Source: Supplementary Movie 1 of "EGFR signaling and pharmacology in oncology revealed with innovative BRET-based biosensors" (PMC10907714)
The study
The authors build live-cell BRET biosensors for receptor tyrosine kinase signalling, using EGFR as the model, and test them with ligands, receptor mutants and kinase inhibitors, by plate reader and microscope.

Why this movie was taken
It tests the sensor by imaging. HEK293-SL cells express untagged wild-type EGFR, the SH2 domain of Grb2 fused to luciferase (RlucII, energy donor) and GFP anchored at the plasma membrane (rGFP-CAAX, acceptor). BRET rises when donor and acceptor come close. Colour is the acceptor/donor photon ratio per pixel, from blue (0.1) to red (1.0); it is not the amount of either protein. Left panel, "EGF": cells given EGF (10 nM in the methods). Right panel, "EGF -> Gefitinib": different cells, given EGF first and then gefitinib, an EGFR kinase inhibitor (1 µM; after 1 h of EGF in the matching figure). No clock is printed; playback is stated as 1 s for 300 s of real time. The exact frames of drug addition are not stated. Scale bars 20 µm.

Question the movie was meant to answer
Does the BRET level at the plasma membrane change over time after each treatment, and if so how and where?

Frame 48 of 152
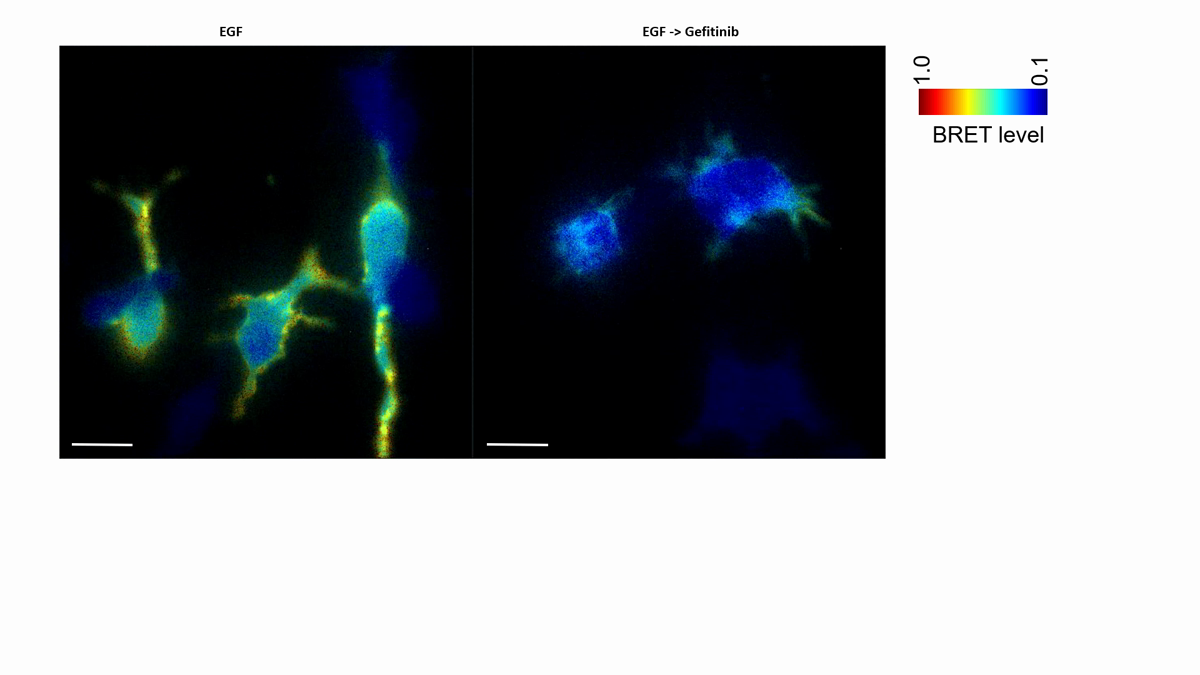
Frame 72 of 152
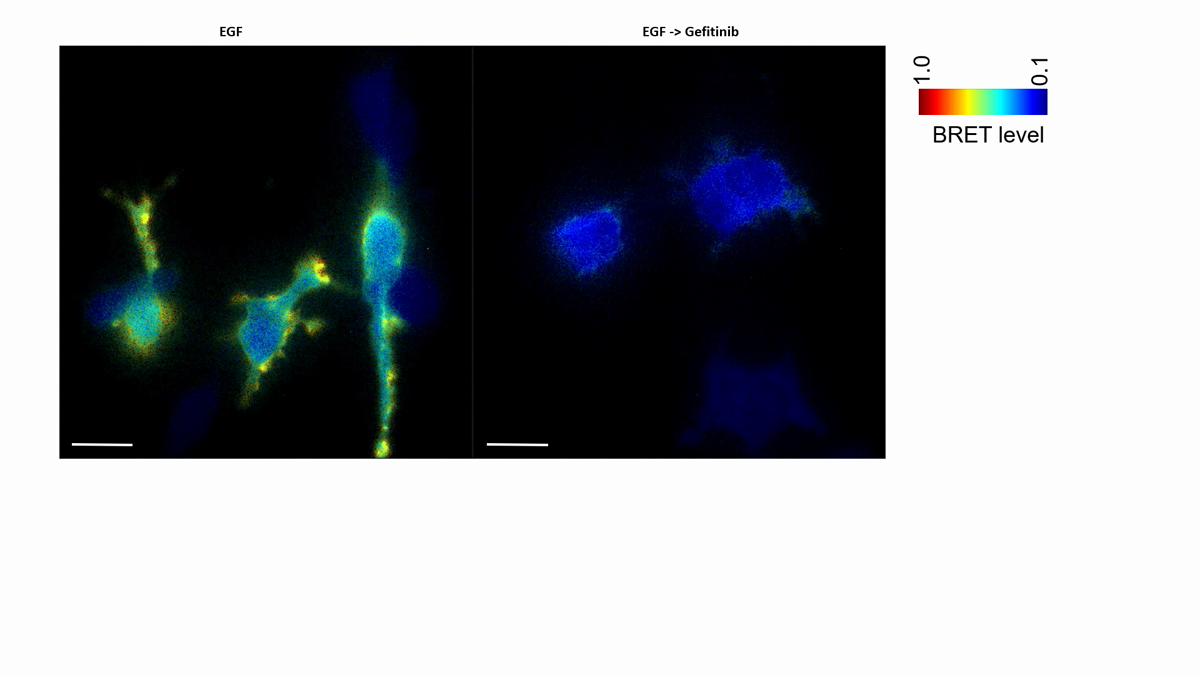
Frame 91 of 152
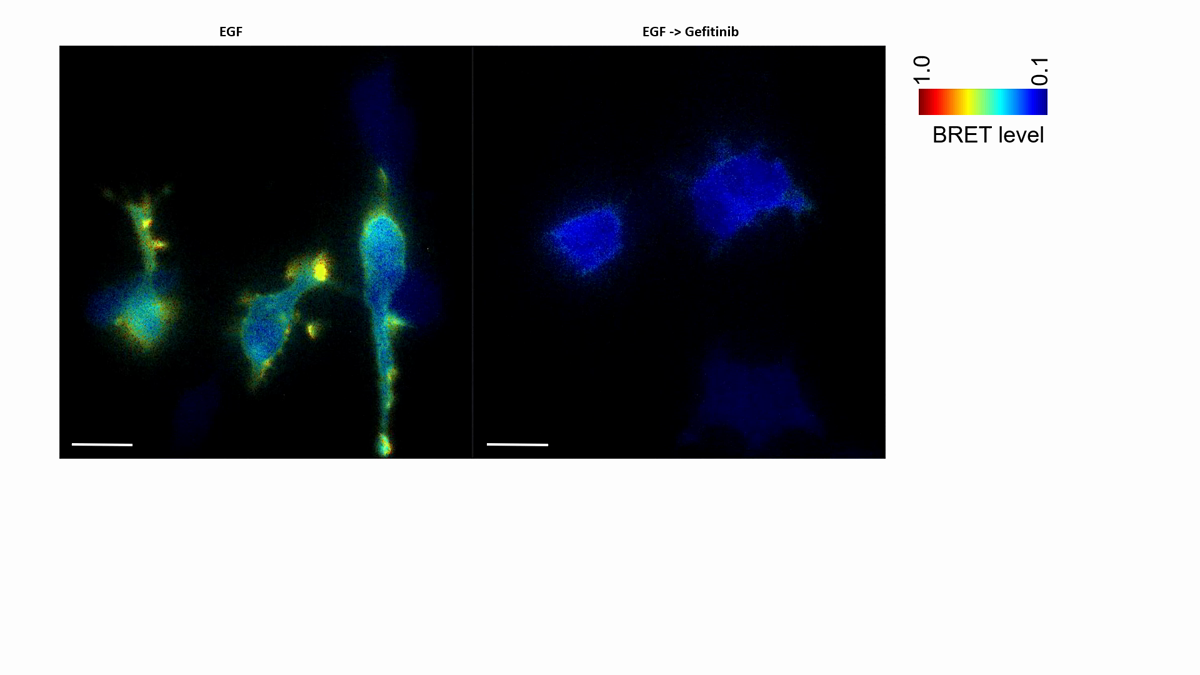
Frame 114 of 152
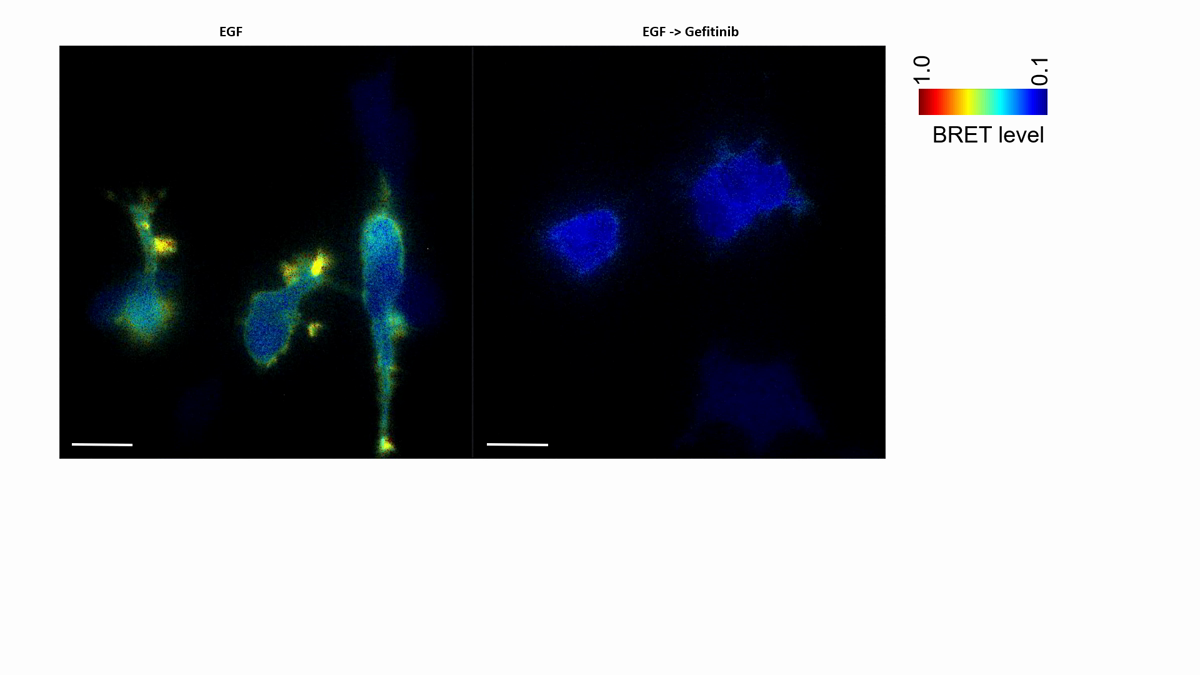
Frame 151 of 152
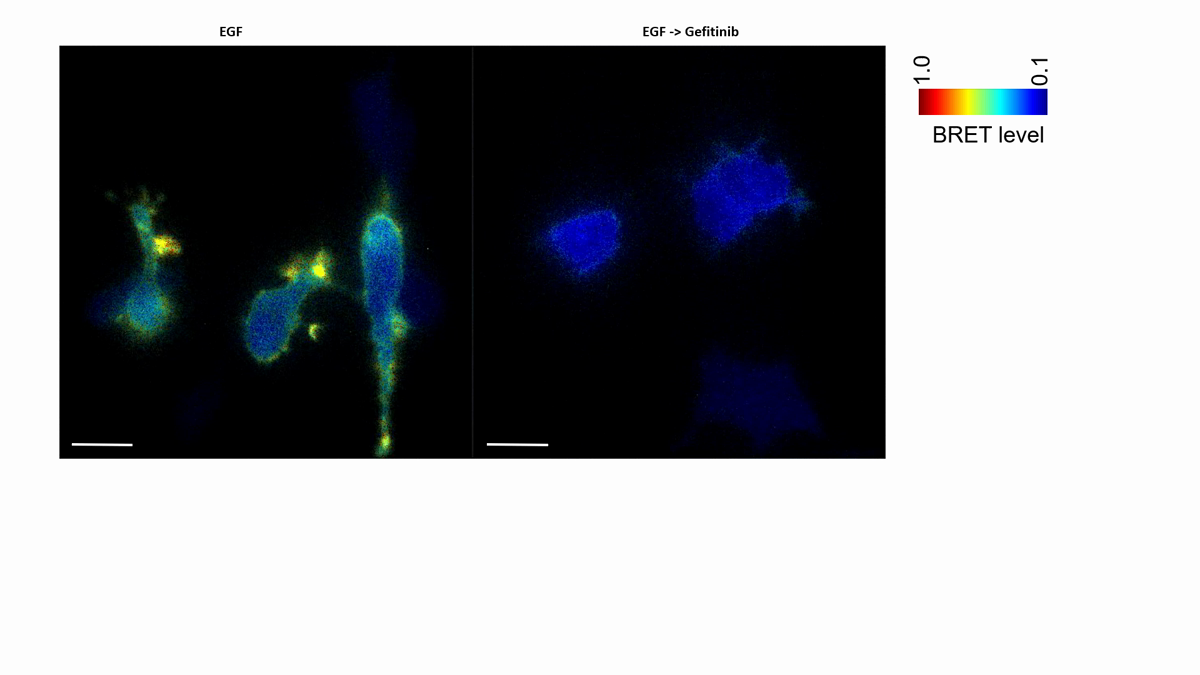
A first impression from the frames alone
Compact high-BRET masses hold their ratio while the rest of the cell declines. A curved high-ratio patch appears by frame 61, compacts by 78 and stays near 0.6 to the end, while the same cell's body and rim lose BRET. A second mass joins it from about frame 99. If folded membrane were the whole explanation, the masses should drift down with the rest of the cell, unless folding keeps increasing. This raises the possibility of a site where EGFR is protected from phosphatases or endocytosis, or where active receptor is clustered. Folded membrane, saturation of the ratio and loss of unbound donor from a thin structure remain possible.

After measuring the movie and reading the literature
Bright EGF-signal clumps hold while cell fades
After EGF, two bright clumps at the tip of one shrinking cell keep a high signal while its body and most nearby thin processes slowly lose theirs; heaped-up membrane is the likelier reason, but the movie cannot rule out longer-lasting receptor activity there.

The decisive controls are absent: no membrane reference, no raw photon counts, no receptor label and no inhibitor added after the masses formed. The cause is therefore untested.

What is seen, in one cell of one movie: after EGF the branched cell withdraws its processes, and a yellow crescent at the tip rounds into a mass of about 8-23 square micrometres. A second mass appears beside it from about frame 87-90. Both hold, 2 of 2: the main mass stays at 0.59-0.64 over 12 distinct images with no net change, and the second at 0.56-0.61 from frame 96. The same cell's rim falls 18% and its core 21%. Frames 127-152 are one frozen image.

The first reader argued that folded membrane should fade with the rest of the cell. The natural test is thin membrane with little cytoplasm. At first this seemed to hold its ratio too, but those regions contained bright foci. With foci removed, 4 of 6 thin regions fall 9-16% and 2 of 6 fall 4-5%. This goes against my reading: body rounding alone does not account for the whole decline. Some regions are dim, and stray light may contribute. The body's outer edge also loses about 10%.

In favour of heaped membrane: the body shrinks from 5085 to 3185 pixels, and above-baseline signal shifts from 26% to 57% in the tip, in the same direction under every mask, baseline and gamma tried. The masses do not exceed the level of bright thin process soon after EGF. Foci are not uniformly protected: of 8 matched by position, 5 held or rose and 3 fell or vanished. But the shift in signal would look the same if active receptor, not membrane, gathered or survived at the tip. I put gathered membrane at about 60% and a protected or clustered receptor site at about 20%.

Display clipping affects the main mass, but the unclipped second mass and spur hold as well. Coincidence loss in photon counting cannot be excluded for the brightest pixels.

Fig. 2b shows the mass in both BRET and total luminescence; the passages read do not discuss or trace it. Clustering in bystander BRET imaging (PMC4942582), clathrin plaques holding EGFR and Grb2 (PMC8850434) and EGFR-bearing ruffles are known. What is left is one example with unknown cause. A constitutive membrane BRET pair in the same cells would decide: the same hold means geometry, a fall means longer-lasting recruitment.

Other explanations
Protected or clustered active receptor in the masses, about 20%. For: mass 0% against -9 to -16% in 4 of 6 thin regions; total luminescence is also high there (Fig. 2b); delayed endocytosis of active EGFR with Grb2 at clathrin plaques is published (PMC8850434). Against: R never exceeds bright thin process soon after EGF; 3 of 8 matched foci did fall or vanish; twigs lose only 5%; no receptor label.
Ruffle-derived macropinosomes or receptor being internalised, about 10%. For: EGF ruffles carry and internalise EGFR. Against: no ring or inward travel resolved; masses stay at the tip; the paper's endosome sensor shows nothing at 10 min (Fig. 3d), though that sensor would not mark macropinosomes lacking the endosome anchor.
Photon-counting, denoising, stray light or display effect, about 10%. For: main mass clipped; coincidence loss in 100-ms photon-counting frames could bias R in the brightest pixels; dim thin regions (V 35-45) may be pulled by glare, which could itself produce part of their fall. Against: unclipped second mass and spur hold; pre-EGF clipped pixels read 0.30-0.36.
Shed debris: possible for the spur only.

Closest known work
Nearest: PMC4942582 (opened, passages), the enhanced bystander BRET imaging paper: receptor/beta-arrestin2 clustering at plasma membrane and endosomes, same method. What is left as new here: one example of EGF-induced SH2(Grb2) BRET masses holding their ratio while the same cell's body declines, cause untested.
PMC8850434 (opened, passages): EGF enlarges flat clathrin lattices that hold active EGFR and Grb2 and delay endocytosis. Same pair and idea; ventral plaques in HSC3 by TIRF/EM, not micrometre masses.
PMC9264614 (opened, passages): EGF-induced circular dorsal ruffles with EGFR and PI3K-AKT signalling in Hep3B; fixed-cell staining, not BRET.
PMC11507850 (opened, passages): review of EGF ruffling, Grb2 link and EGFR internalisation through ruffles.
PMC8355319 (opened, passages): ruffles with a membrane marker beside a PI3K-product probe in macrophages, the control missing here.
PMC9012786 (opened, passages): EGF ruffling and macropinocytosis in A431.
PMC13102277, PMC9181613 (search abstracts only): nanoscale EGFR-Grb2 assemblies and reconstituted condensates.

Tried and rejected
My first argument, that thin processes hold like the masses and so refute the reader's premise, is withdrawn: with foci removed, 4 of 6 thin regions fall 9-16%. Frozen frames as the cause: the hold spans 12 distinct images, 60 to 127. Display clipping as the whole cause: unclipped second mass and spur hold. Ratio simply following brightness: little dependence below V 200 at frames 48-102 (medians mostly 0.36-0.50); late, the brightest pixels are mainly the masses. Claim that ratio follows compactness in neighbours: only suggestive, since fixed windows were used and foci move. Global fading cancels in the ratio apart from background. A check failed on syntax and was rerun as 23. The focus detector also flagged the scale bar at (444,104), which was excluded. Searches for an EGFR-Grb2 FRET study in ruffles, recalled from memory, found no open copy.

